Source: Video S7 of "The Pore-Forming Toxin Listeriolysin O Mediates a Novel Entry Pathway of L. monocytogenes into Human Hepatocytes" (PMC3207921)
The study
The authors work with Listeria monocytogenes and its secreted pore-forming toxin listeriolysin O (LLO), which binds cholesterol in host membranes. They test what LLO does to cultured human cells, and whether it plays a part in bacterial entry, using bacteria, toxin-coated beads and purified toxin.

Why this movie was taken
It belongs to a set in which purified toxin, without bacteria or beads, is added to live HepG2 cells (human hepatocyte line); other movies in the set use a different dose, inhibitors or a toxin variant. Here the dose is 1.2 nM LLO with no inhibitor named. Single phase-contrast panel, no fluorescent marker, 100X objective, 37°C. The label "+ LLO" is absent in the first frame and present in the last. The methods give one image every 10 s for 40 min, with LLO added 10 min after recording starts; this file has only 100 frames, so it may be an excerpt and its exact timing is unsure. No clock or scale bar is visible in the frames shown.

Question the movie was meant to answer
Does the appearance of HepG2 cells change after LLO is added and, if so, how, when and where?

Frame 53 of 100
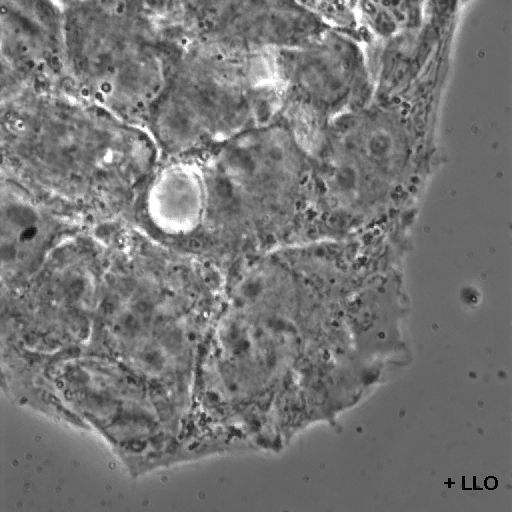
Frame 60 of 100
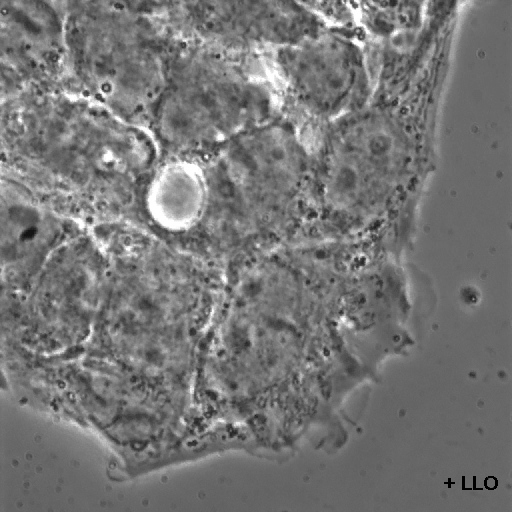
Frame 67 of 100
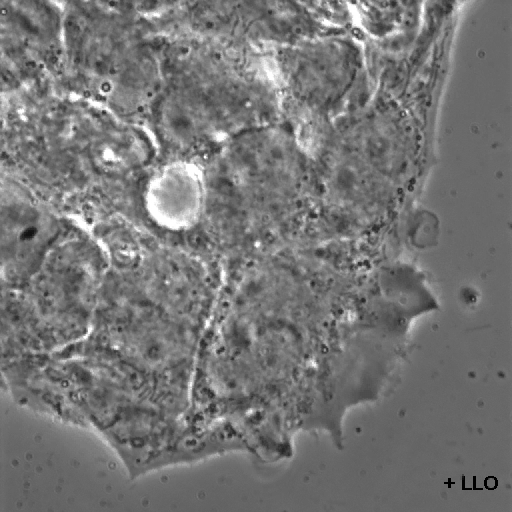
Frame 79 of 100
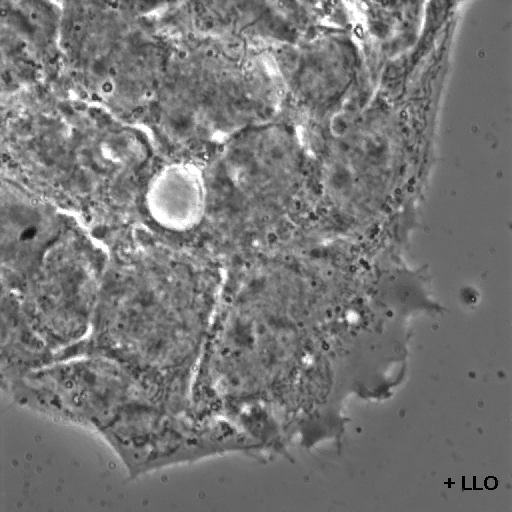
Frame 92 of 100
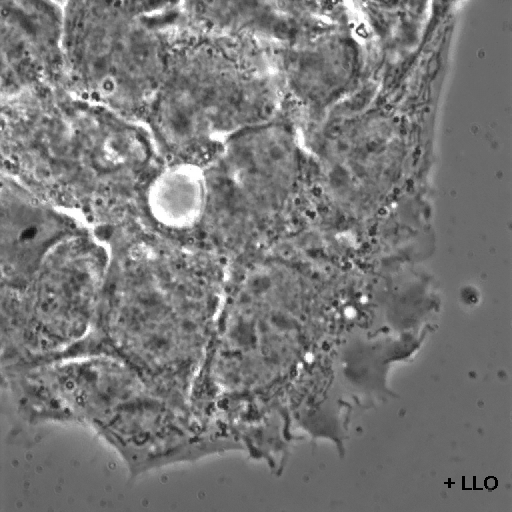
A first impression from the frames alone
Bright round bodies form behind the ruffles and the largest stays in place. Seen: a diffuse bright patch lies near the base of the corner from about frames 54-63, becomes a compact bright body by about frame 74, and stays at nearly the same place to frame 100. Others join it by frame 92, and a lower pair becomes one elongated body by frame 100. Established: macropinosomes form from ruffles, but usually move inward and shrink or mature. Inference: a stationary, non-shrinking body at the original site is atypical. It could be a tethered vacuole, a fluid pocket trapped under a folded lamella, a dorsal invagination, or a macropinosome whose traffic is stalled. The notes call these bodies probable macropinosomes but do not discuss their immobility.

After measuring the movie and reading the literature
Bright round bodies form behind toxin-induced ruffles
In one liver cell ruffling after Listeria toxin, three bright bodies appeared just behind the ruffles, and the largest moved inward while rounding up and then stayed almost still for about ten minutes, which resembles ordinary fluid uptake by ruffling, although no tracer or toxin-free ruffling control shows what the bodies are or whether the toxin holds them in place.

What these bodies are cannot be tested here: there is no fluid tracer, no membrane dye and no toxin-free ruffling control. The one control test I could run did not show that such marks are absent without normal ruffling.

In Video S7 one marginal HepG2 cell ruffles after listeriolysin O. Three bright bodies then appear behind its edge. The largest starts as a streak at frames 52-54, moves about 20 pixels inward while changing shape, and is round by frame 70. Focus is steady from frame 49 to 91, so this condensation is not a focus effect, though earlier frames lie at other focal planes. It then stays within about half a pixel for frames 70-85, steps 4-5 pixels, and stays again.

That stillness holds for 1 of 3 bodies. The second wanders by about 2 pixels and drifts inward, and the third moves about 10 pixels toward the margin at the end. Size is also less fixed than first said: the largest body's area falls about 25% from frame 75 to 99, although clipped brightness makes this unsure. Touching lower bodies keep a neck, so fusion is not shown.

In Video S6, the only other ruffling movie opened, bright dots form inside a ruffle, condense and persist to the end, but move in, out and in again. A second cluster forms later. Formation thus repeats in 2 of 2 ruffling movies; strict stillness does not.

Controls are mixed. New bright marks near the margin were also tracked in the cytochalasin, genistein and non-pore-forming-toxin movies: 11, 7 and 3, against 7 in S7. Most are halos, borders or granules in the pixels, but at least two arise beside marginal folds. Two long-lived control bodies, present before toxin, also barely move.

The best reading is ruffle-derived fluid compartments, probably macropinosomes. The nearest work, on growth-factor-treated fibroblasts, shows this sequence in phase contrast and adds a later run to the nucleus. Another study describes irregular young macropinosomes held in cortical actin before becoming round. What is left as new is the toxin and cell type, in one cell and one cell group. A toxin-caused arrest is unsupported.

The paper reports ruffling but, in the passages found, not these bodies; Figures 5, 8, 9 and S6 do not show them.

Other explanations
Shares overlap where noted.
(1) Open pocket or dorsal invagination under a folded lamella, about 15% (part of the 70% for ruffle-derived fluid compartments). For: ruffle base; tail on B; C moves with the margin. Against: A stays round while the lamella retracts. Open versus sealed cannot be told here.
(2) Phase halo or thickness effect beside a fold, about 12%. For: S8 (282,85) is a bright wedge and S9 (108,78) and S8 (432,374) are bright marks beside folds, under actin or tyrosine-kinase inhibition. Against for A: compact, round, isolated from any fold for 30 frames. Stronger for the smaller bodies.
(3) Pre-existing bright organelle brought to the margin or into focus, about 10%. For: a small bright body in S8 (371,161) is there by frame 32 and moves about 32 px inward without ruffling; pre-49 focus differs in S7. Against for A: it assembles from a streak at constant focus.
(4) Osmotic vacuole from pore damage, about 5%. For: swelling and lucent bodies in calcium-free S5; S6 figure confirms much more dye entry without calcium. Against: streak first, then inward sweep.
(5) Lipid droplet or display artefact, about 3%. Against: dark granules in the same plane.
Overlapping add-on: toxin-stalled traffic, about 7%. No test separates it from normal dwell.

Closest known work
NEAREST: PMC4689489 (opened). Phase-contrast movies (10-s frames) of PDGF-treated fibroblasts show ruffles becoming circular phase-bright macropinosomes, often over 2 um2. Same: method, sequence, look, approximate size. Differs: growth factor, fibroblasts, and a later run to the nucleus. Left as new: the same look in HepG2 cells (1 cell in S7, 1 cell group in S6) given soluble LLO, with no identity test.
PMC8590015 (opened): new macropinosomes are irregular and actin-coated, then squeezed inward and round. Like A at frames 53-70; differs in RPE1 cells and no toxin.
PMC8355319 (opened): several macropinosomes from one ruffle area, rounding before independent movement; macrophages.
PMC6215411 (opened by keyword, a check, no matches): abstract says LLO pore repair is not by increased endocytosis.
PMC6204736 (opened): InlB makes hepatocytes ruffle; vesicles not found in passages read.
PMC3705283 (opened): toxin review; LLO delays vacuole maturation in macrophages, no ruffle vesicles found.
PMC9203271 (abstract only): shrinkage needs ion efflux.

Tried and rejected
Debris template matching for drift failed (correlation about 0.3); patch registration is a rough substitute. The first blob tracker missed the plain S6 bodies because of intensity rescaling. It was corrected, after which it found the S6 bottom body as a positive check, but it still catches borders, halos and granules, so raw counts do not separate toxin from controls (new marginal tracks S7 7, S6 3, S8 11, S9 7, S10 3). My earlier statement that controls held no ruffle-derived bodies by eye rested on 6 frames each and is withdrawn: S8 (432,374) and S9 (108,78) are possible exceptions. Earlier claims that A does not shrink and that the bodies in general stay put are narrowed. Tracks before frame 52 in a check followed unrelated texture. Brightness over time was not used because of clipping.

